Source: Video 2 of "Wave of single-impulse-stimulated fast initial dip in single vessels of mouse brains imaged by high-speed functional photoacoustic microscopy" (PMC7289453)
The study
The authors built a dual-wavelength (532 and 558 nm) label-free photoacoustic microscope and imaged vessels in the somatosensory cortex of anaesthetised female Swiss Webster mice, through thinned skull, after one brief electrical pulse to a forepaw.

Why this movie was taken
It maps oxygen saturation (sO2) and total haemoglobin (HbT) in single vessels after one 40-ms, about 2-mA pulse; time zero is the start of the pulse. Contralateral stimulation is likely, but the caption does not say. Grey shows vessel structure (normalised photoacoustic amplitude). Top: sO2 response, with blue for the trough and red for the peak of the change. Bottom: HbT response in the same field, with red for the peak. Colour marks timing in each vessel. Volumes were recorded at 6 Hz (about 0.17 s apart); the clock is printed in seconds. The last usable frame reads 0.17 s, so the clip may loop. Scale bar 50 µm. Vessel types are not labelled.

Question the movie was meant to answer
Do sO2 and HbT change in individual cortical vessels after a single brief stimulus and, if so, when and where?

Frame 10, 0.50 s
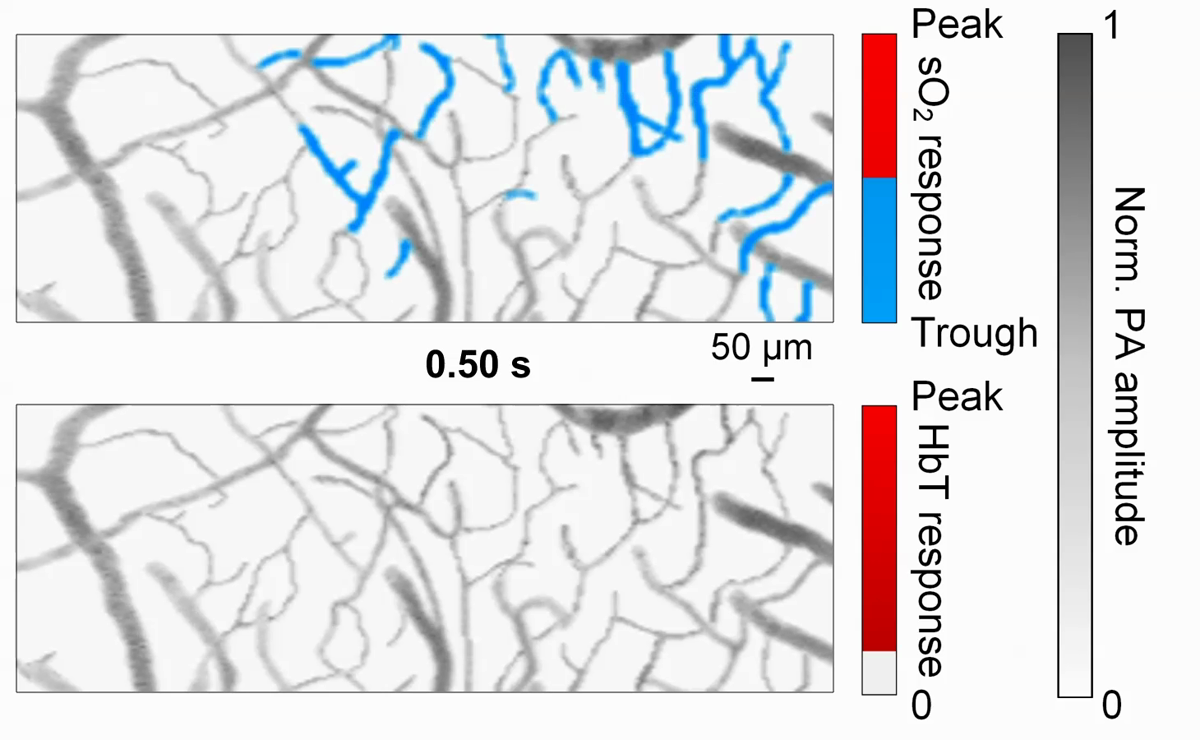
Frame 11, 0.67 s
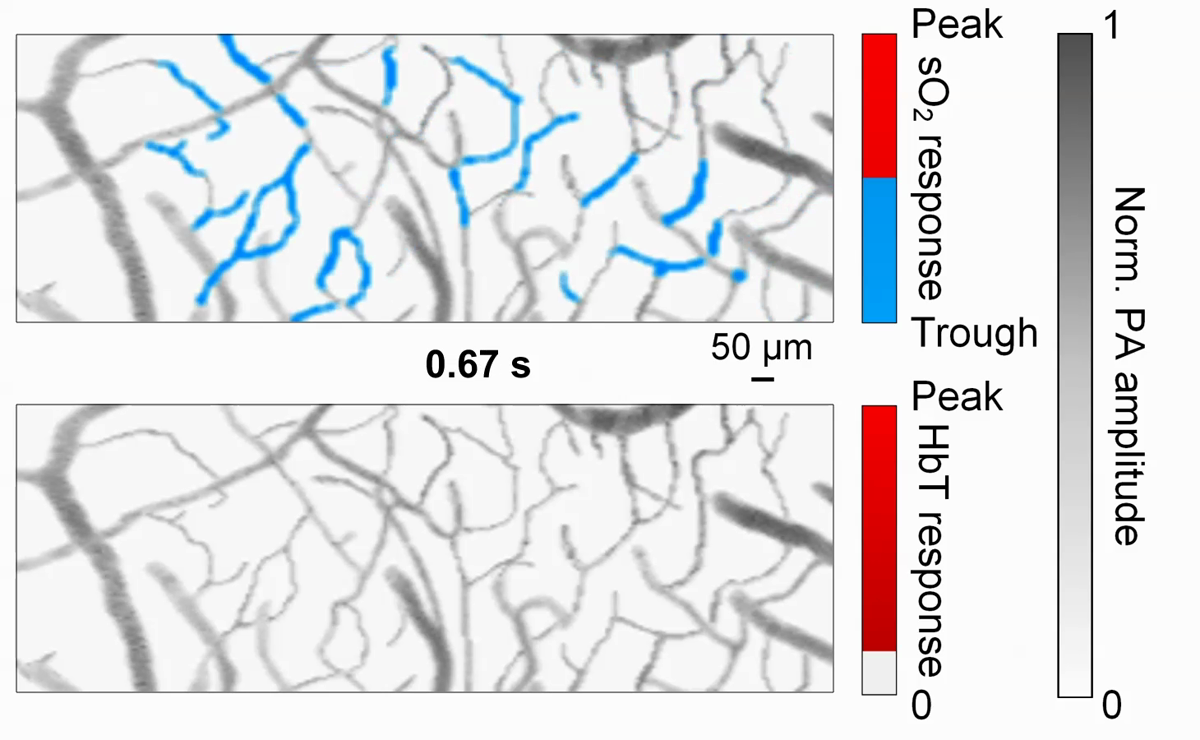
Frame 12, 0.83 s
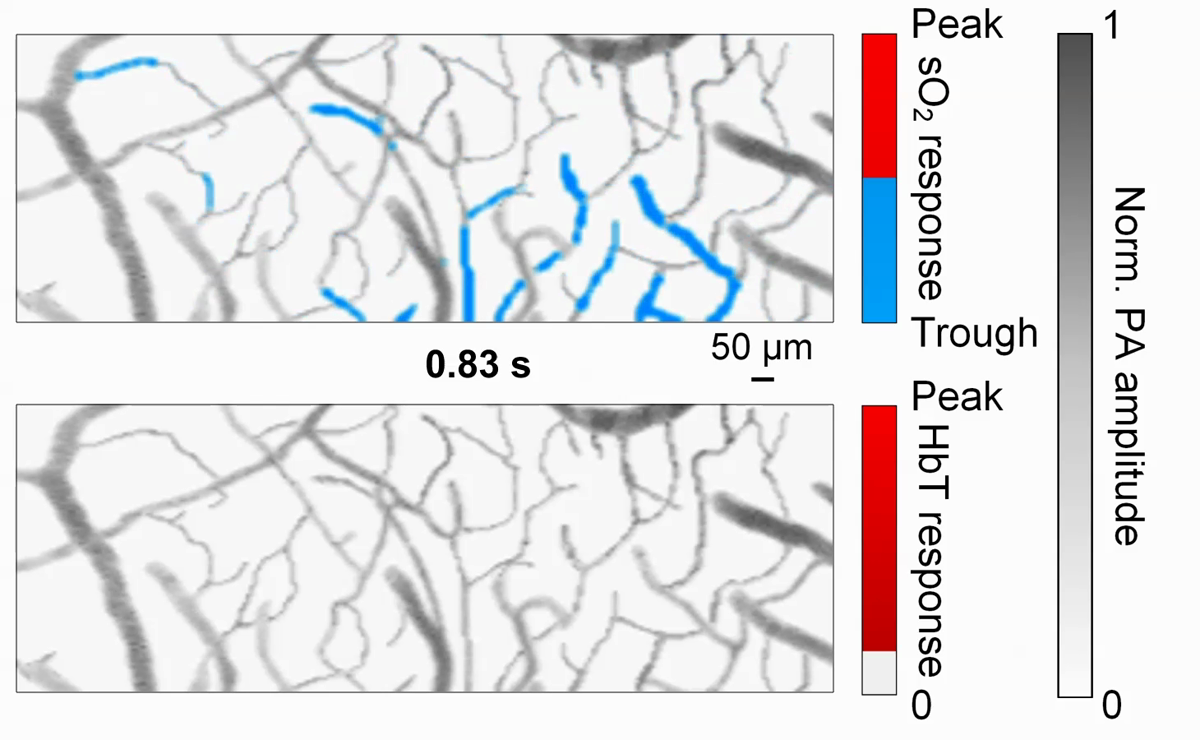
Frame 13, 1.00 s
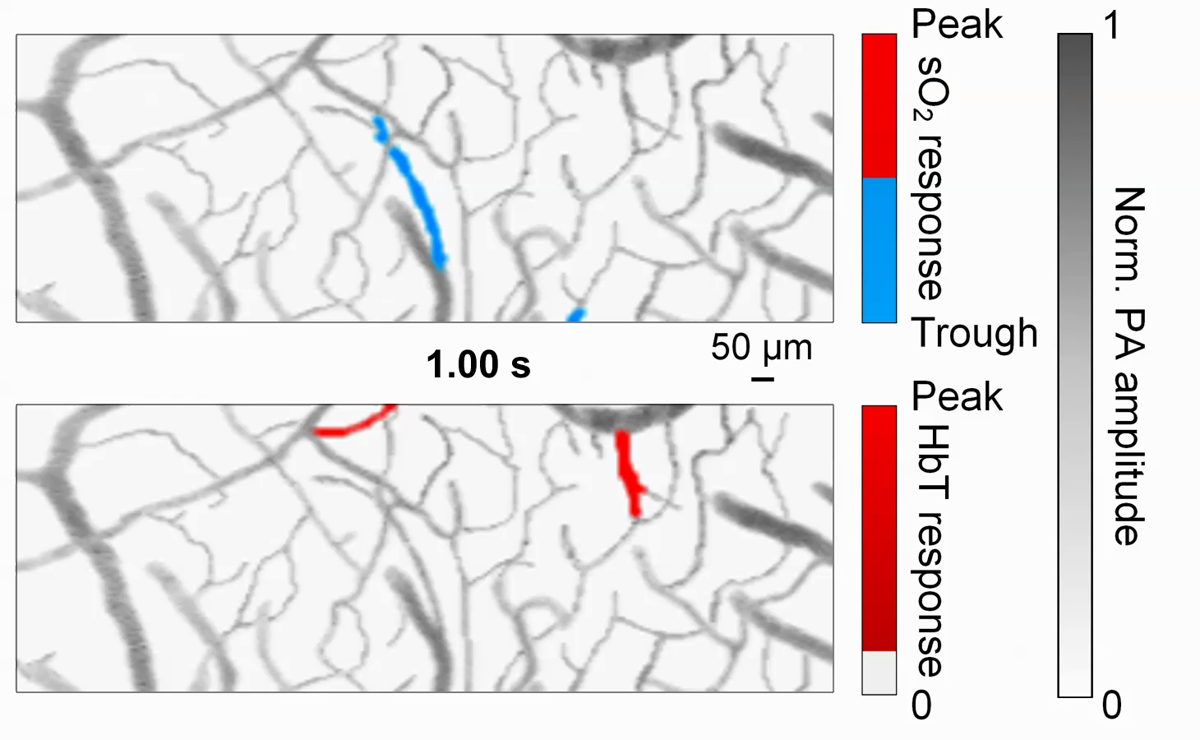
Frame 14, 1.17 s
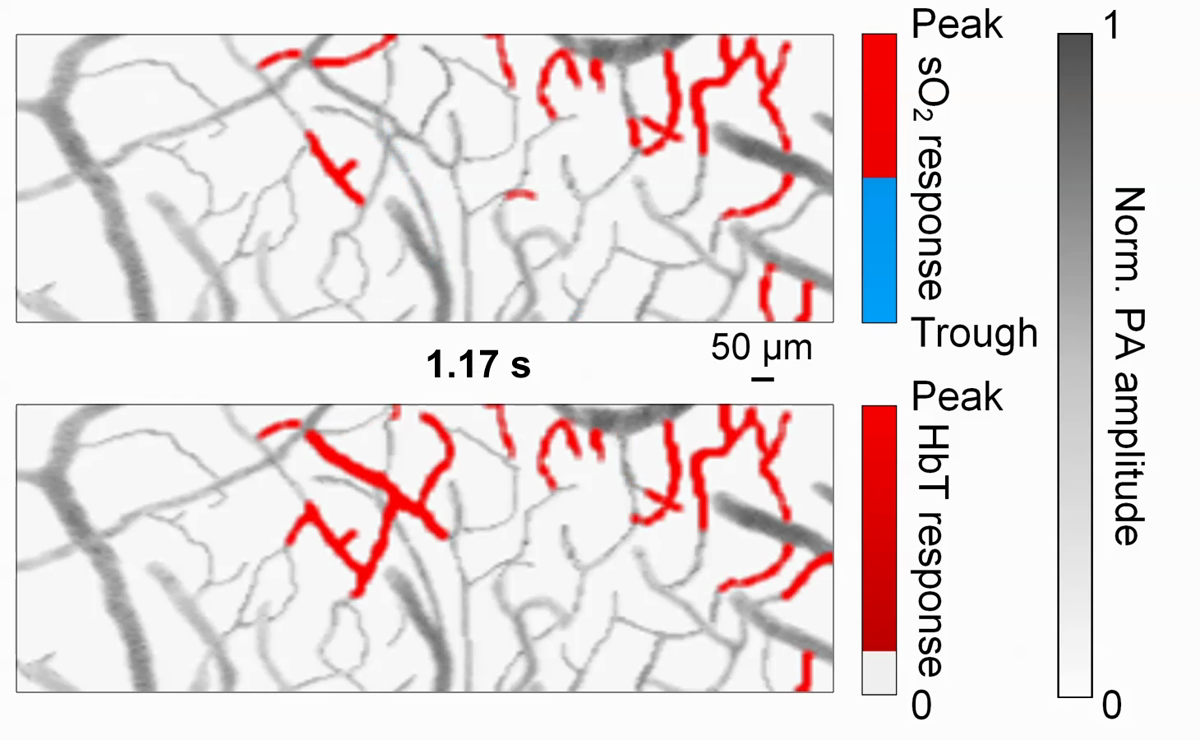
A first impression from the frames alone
The oxygen overshoot takes longer to cross the network than the dip. Frames: sO2 troughs run from 0.50 to 1.00 s (0.50 s span), while sO2 peaks run from 1.17 to 1.83 s (0.67 s span). The vessel below the central junction troughs at 0.83 s and the venule beside the central vein at 1.00 s, yet both peak at 1.83 s. Trough-to-peak intervals therefore range from about 0.67 s near arteries to 1.0 s in one venule. Established: functional hyperaemia normally speeds flow, so if both waves were carried only by red cells the later one should cross faster. Inference: the extremes are not simply moving packets of blood. The dip may start nearly everywhere and end when supply arrives, while the overshoot depends more on transport, dispersion and mixing. The difference is only one volume overall, so it is suggestive.

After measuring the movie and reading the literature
Oxygen rebound spreads slower than the dip
After one brief paw pulse, the oxygen dip in mouse cortical vessels bottoms out within about half a second across one field, but the rebound peak is spread over a longer time because downstream vessels recover late, a pattern the authors already plot as time courses averaged over five mice.

What could not be tested comes first: no movie gives flow speed, direction, repeated trials or an ipsilateral control, so the cause is inferred, and all counts come from one field.

After a single forepaw pulse, oxygen saturation in these cortical vessels first falls and then rebounds. The first reader noticed that the rebound takes longer to cross the network than the dip. Troughs occupy four volumes (0.50-1.00 s) and sO2 peaks five (1.17-1.83 s). That one-volume gap is not evidence, since identical delays read at 6 Hz give such a span in 68% of draws. Matching trough and peak in the same vessel pieces is stronger: 23 of 48 pieces have an interval longer than the shortest 0.67 s, and peak times spread 1.61 times as widely as trough times, beyond the null's 99.9th percentile and 1.43-1.76 under a spatial block bootstrap. The effect sits mainly in the right half of the field (slope 1.67±0.12); the left half alone is not clearly above 1 (1.17±0.15).

The companion movie shows graded sO2 change in the same field and is probably the same dataset, so it is a consistency check. Dip half-onset varies little (SD 0.058 s, 48 pieces) and half-recovery much more (0.158 s); among 43 pieces with a visible overshoot its centroid spread is 0.195 s.

The best reading is a sum of two events. Local oxygen use pulls saturation down at about the same time in most vessels; oxygenated inflow then arrives, last in downstream vessels. A late arrival prolongs the dip and moves the rebound peak more than the trough. A toy sum gives slopes above 1 without slower blood, which shows sufficiency only. The sO2 peak shares its volume with the haemoglobin peak in 34 of 47 pieces. Against a purely common onset, 8 of 48 pieces start late, 7 of them on the left, including the venule beside the central vein (also Fig. 2c), so some of the dip there is probably carried in. Mixing and dispersion cannot be separated from this.

The source paper largely has the finding. It reports near-simultaneous dip onset, a trough wave, a later venular overshoot, a longer dip in second-stage venules and hyperaemia that spreads like the overshoot. Figure 5c, over five mice, plots the trough-to-peak gap lengthening from arteriole to venule. Figures 1, 3 and 4 add no timing; the images of Figs. S7 and S9 could not be opened. What remains is a quantification the authors do not state. I score it as real, already in the source paper, and of modest interest.

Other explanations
1. Mixing and dispersion of blood from capillaries with different transit times, broadening the venule dip and delaying its overshoot: about 22% as main cause, likely a contributor. For: the authors propose it for second-stage venules ('out-of-phase influx of deoxygenated blood from different capillaries'); 8 of 48 late onsets suggest some carriage. Against: alone it does not explain the common dip onset in 40 of 48. Not separable here without flow data.
2. Sampling or display artefact (6 Hz bins, one mark per vessel, flat weak overshoot): about 8%. For: the raw span gap is not significant and the left half is weak. Against: ratio exceeds the 99.9th percentile of both nulls, survives block bootstrap, half-recovery also widens, and 1-kHz line scans show the same ordering.
3. One packet of blood carrying both phases, with slower flow in the second: about 5%. Against: common dip onset in most pieces; stimulation shortened capillary transit in another preparation (MTT -9.8%, PMC5841298; longer stimulus). No velocity data here.

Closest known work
PMC7289453 (source, opened; nearest): same data; plots dip, recovery and overshoot by compartment over five mice. Left as new: only a per-vessel slope and interval distribution in one field.
PMC13648850 (opened in passages; preprint, balloon model): an early metabolic branch plus a flow branch shifted by a delay that sets dip latency and depth. Same superposition logic; no vessel network timing.
PMC5841298 (opened in passages): capillary transit time and its spread fall on hindpaw stimulation; no sO2 phase timing.
PMC8270975 (opened in passages): vascular onset times vary across compartments of cortical arbours; no sO2 in the passages read.
PMC10248142 (opened in passages): the initial dip includes an HbT fall; not single-vessel.
PMC3188944 (Devor 2011 overshoot): not in the open collection, unread.

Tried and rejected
First registration of SD001 failed (r=0.32), discarded and redone (r=0.99). Raw span difference rejected as evidence. Second loop of SD002 rejected as a replicate. Trough-only pixels (6321, of which 5278 in the 0.50 s class) excluded by matching pieces. My first onset spread (SD 0.043 s, 43 pieces) left out the late-onset venule because it shows no overshoot colour in SD001; with all 48 it is 0.058 s. No path-length regression: flow direction and vessel class are not labelled. Ten searches found no other single-vessel report of both phases; the collection is limited to open papers.

